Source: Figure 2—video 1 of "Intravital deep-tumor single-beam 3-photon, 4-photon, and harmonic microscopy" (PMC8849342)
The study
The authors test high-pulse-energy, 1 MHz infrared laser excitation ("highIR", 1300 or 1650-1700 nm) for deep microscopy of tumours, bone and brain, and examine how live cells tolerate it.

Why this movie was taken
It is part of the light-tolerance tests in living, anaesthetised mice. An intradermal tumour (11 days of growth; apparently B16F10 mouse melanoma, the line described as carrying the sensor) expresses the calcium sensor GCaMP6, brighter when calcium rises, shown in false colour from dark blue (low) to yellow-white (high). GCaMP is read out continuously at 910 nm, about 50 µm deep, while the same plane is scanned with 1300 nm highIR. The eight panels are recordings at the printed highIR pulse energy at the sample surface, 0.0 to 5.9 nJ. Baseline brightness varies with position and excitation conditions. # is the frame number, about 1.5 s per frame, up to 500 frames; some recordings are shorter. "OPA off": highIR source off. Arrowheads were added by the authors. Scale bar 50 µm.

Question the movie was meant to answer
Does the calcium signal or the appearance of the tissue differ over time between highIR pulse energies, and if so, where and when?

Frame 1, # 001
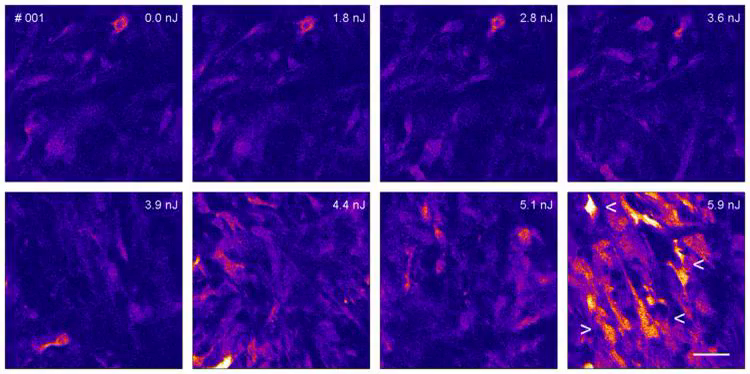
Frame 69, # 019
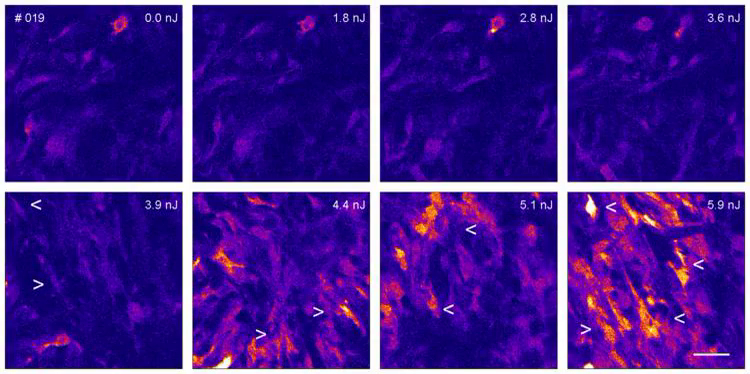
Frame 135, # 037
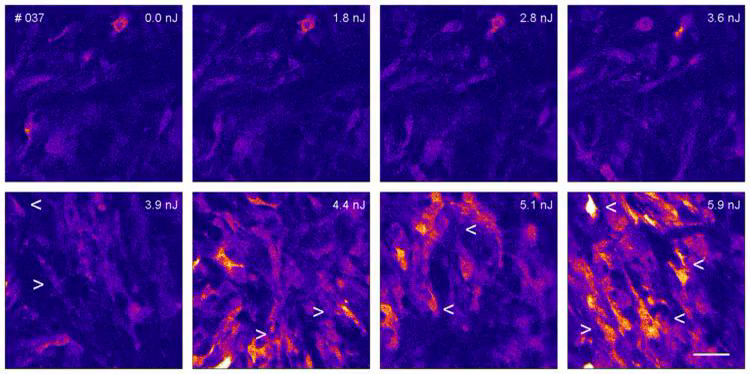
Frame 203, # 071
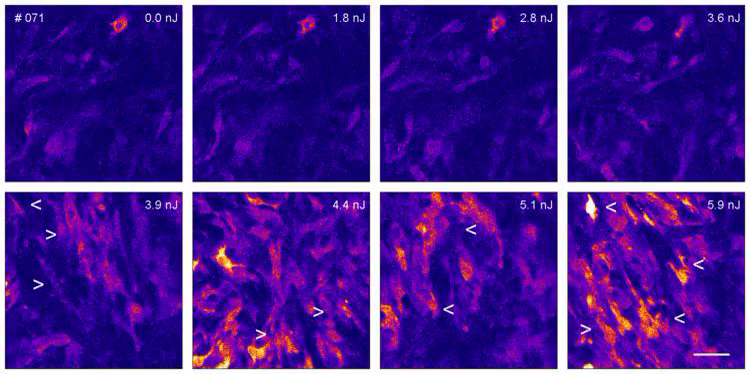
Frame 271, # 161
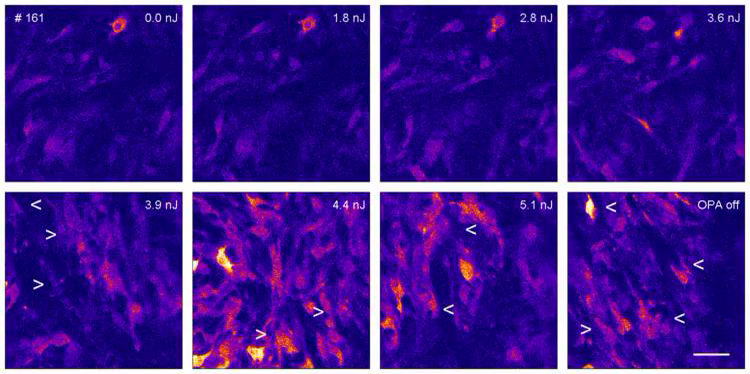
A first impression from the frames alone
Brightening in the first seconds may mix a calcium response with highIR-driven sensor emission. Seen: selected cells brighten by # 003 at 3.9, 4.4 and 5.1 nJ. When highIR later stops at 5.9 and 5.1 nJ, the whole image drops at once by roughly 40 to 50% of the signal above background. Inference: if highIR reached full power just after # 001, an onset step of directly excited GCaMP is expected too. Cell selectivity does not exclude this, because an axial offset between the 1300 and 910 nm foci would add emission mainly from cells in the highIR plane. A real calcium response should exceed the shutdown step of the same cell, or decay while highIR continues. The elongated cell at 4.4 nJ that dims later fits the latter. This affects the threshold reading.

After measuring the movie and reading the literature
First-seconds brightening is not laser switch-on glow
When the strong infrared laser stops, the whole image loses about 40-50% of its brightness almost at once, most likely because that laser was itself lighting the sensor, but the patchy brightening in the first seconds does not behave like such a light step and is best read as a calcium rise on top of an already lit image.

What could not be tested comes first: there is no laser log, no 910-only interleaved frame and no calcium-insensitive control, so calcium as the cause is inferred.

Tumour cells carrying a calcium sensor were read out with a weak 910 nm beam while a strong 1300 nm beam scanned the same plane. The first reader asked whether early brightening at 3.9-5.1 nJ is partly light excited by the strong beam, since the image dims when that beam stops.

The dimming is real. In the 5.9 nJ recording the switch falls inside one frame: rows above are unchanged, rows below near half. All 146 tiles drop. At 5.1 nJ the median falls to 0.61. The loss resembles the 910-only image that remains. Direct excitation of the sensor is the simplest cause; the dose dependence is compatible with three photons but rests on two different fields and is too loose to prove it. The shared low-dose field did not show the small rise extrapolated.

The early brightening is different. At 5.1 nJ, 72 of 147 tiles hardly changed at onset, yet 69 of those 72 dropped at shutdown. At 5.9 nJ no tile of 147 reached the two-fold step that a switch-on predicts. The paper says #1 is already highIR-excited, which fits. The reader's own test is met in 10 of 10 responding 5.1 nJ patches, but only 45 of 66 responding tiles. Many patches later fade with the beam on: 7 of 9, 4 of 7 and 6 of 10 at 3.9, 4.4 and 5.1 nJ, although tissue motion can mimic fading. At 3.9 nJ the effect is small: 25 of 119 tiles reach the extrapolated step against 11 in the next interval, so a minor onset contribution is not excluded there.

In the 1650 nm movie, which has a baseline without highIR, no uniform upward step appears; responses are patchy. A small unexplained dimming occurs at low energy.

The paper reports the 3.9 nJ onset responses. I did not find the shutdown step or curves for 4.4-5.9 nJ. That both wavelengths excite GCaMP is known; PMC7028383 alternates the beams and sorts the signals.

So the direct emission is supported, and its mixing into the onset is not, most firmly at 5.1 and 5.9 nJ. Steady direct emission present from #1 would largely cancel in frame-1 normalization, so it should not inflate the threshold (inference). The remaining value is a caution about comparing raw brightness.

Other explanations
R1 (reader): highIR reached full power after #001. About 5% at 5.1 nJ, 10-15% as a contribution at 3.9 nJ. For: mean rises (8, 28, 53%) have the size order of the extrapolated direct share (29, 41, 64% of 910 emission); 25 of 119 tiles at 3.9 nJ reach the extrapolated step, against 11 in the next interval. Against: about half the tiles hardly change, and the same tiles drop at shutdown at 5.1 nJ.
R2: axial offset makes direct emission cell-selective. About 5%. For: an offset of ~6 um is stated for the separate in vitro setup. Against: selection should recur at shutdown, yet shutdown reached 69 of the 72 spared tiles; the in vivo legend says same focal plane. The tissue changed between onset and shutdown, which weakens this.
R3: focus or tissue jump. 5-10%. For: at 5.1 nJ the pattern changes between #5 and #7. Against for #1-#3: shift 0.2 px or less.
R4: shutdown loss is calcium recovery or bleaching. Under 3%: within-frame edge at 5.9 nJ, then flat. At 5.1 nJ it is sampled only 10 frames apart.
R5: responses completed within #001, explaining the bright 5.9 nJ start. Untestable here.

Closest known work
Nearest: PMC7028383 (opened at passages). Same: 1320 nm and 920 nm beams both excite GCaMP6s; the authors alternate them on a microsecond scale and sort the signal by laser clock. Differs: mouse brain, no tumour, no shutdown step. PMC8849342 (source, opened): same recordings, reports the onset responses; shutdown step not found in it. PMC2324058 (opened at passages): femtosecond pulses start calcium waves or oscillations in cultured COS and GH3 cells; differs in dye and setting. PMC4208781 (not opened; search abstract only): rising endogenous fluorescence marks photodamage. Left as new: only the size of the direct share in these two recordings and the onset/shutdown comparison.

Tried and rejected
- Field means alone fit the reader's idea by size; the spatial test does not.
- Row test for a switch-on inside #003: uneven profiles, no sharp edge like #121.
- Dose test in the shared 0-2.8 nJ field: no rise; against direct emission there or hidden by focus change.
- 1650 nm movie: the Fire scale fits poorly; used only for presence or absence. At 3 and 5.7 nJ tiles fall to 0.97 and 0.95 at onset and to 0.94 and 0.92 later, a small dimming I do not explain; at 7 nJ 8-13% of tiles rise more than 1.3-fold.
- Onset fold against on/off ratio fails in 21 of 66 responding tiles at 5.1 nJ.
- Some patches lie near arrowheads added after #001 (3.9 nJ (51,90); 5.1 nJ (80,120)) and may be affected; masks were applied. Blank frames after 5.9 nJ #241 and banded 5.1 nJ frames were not used for shutdown counts.

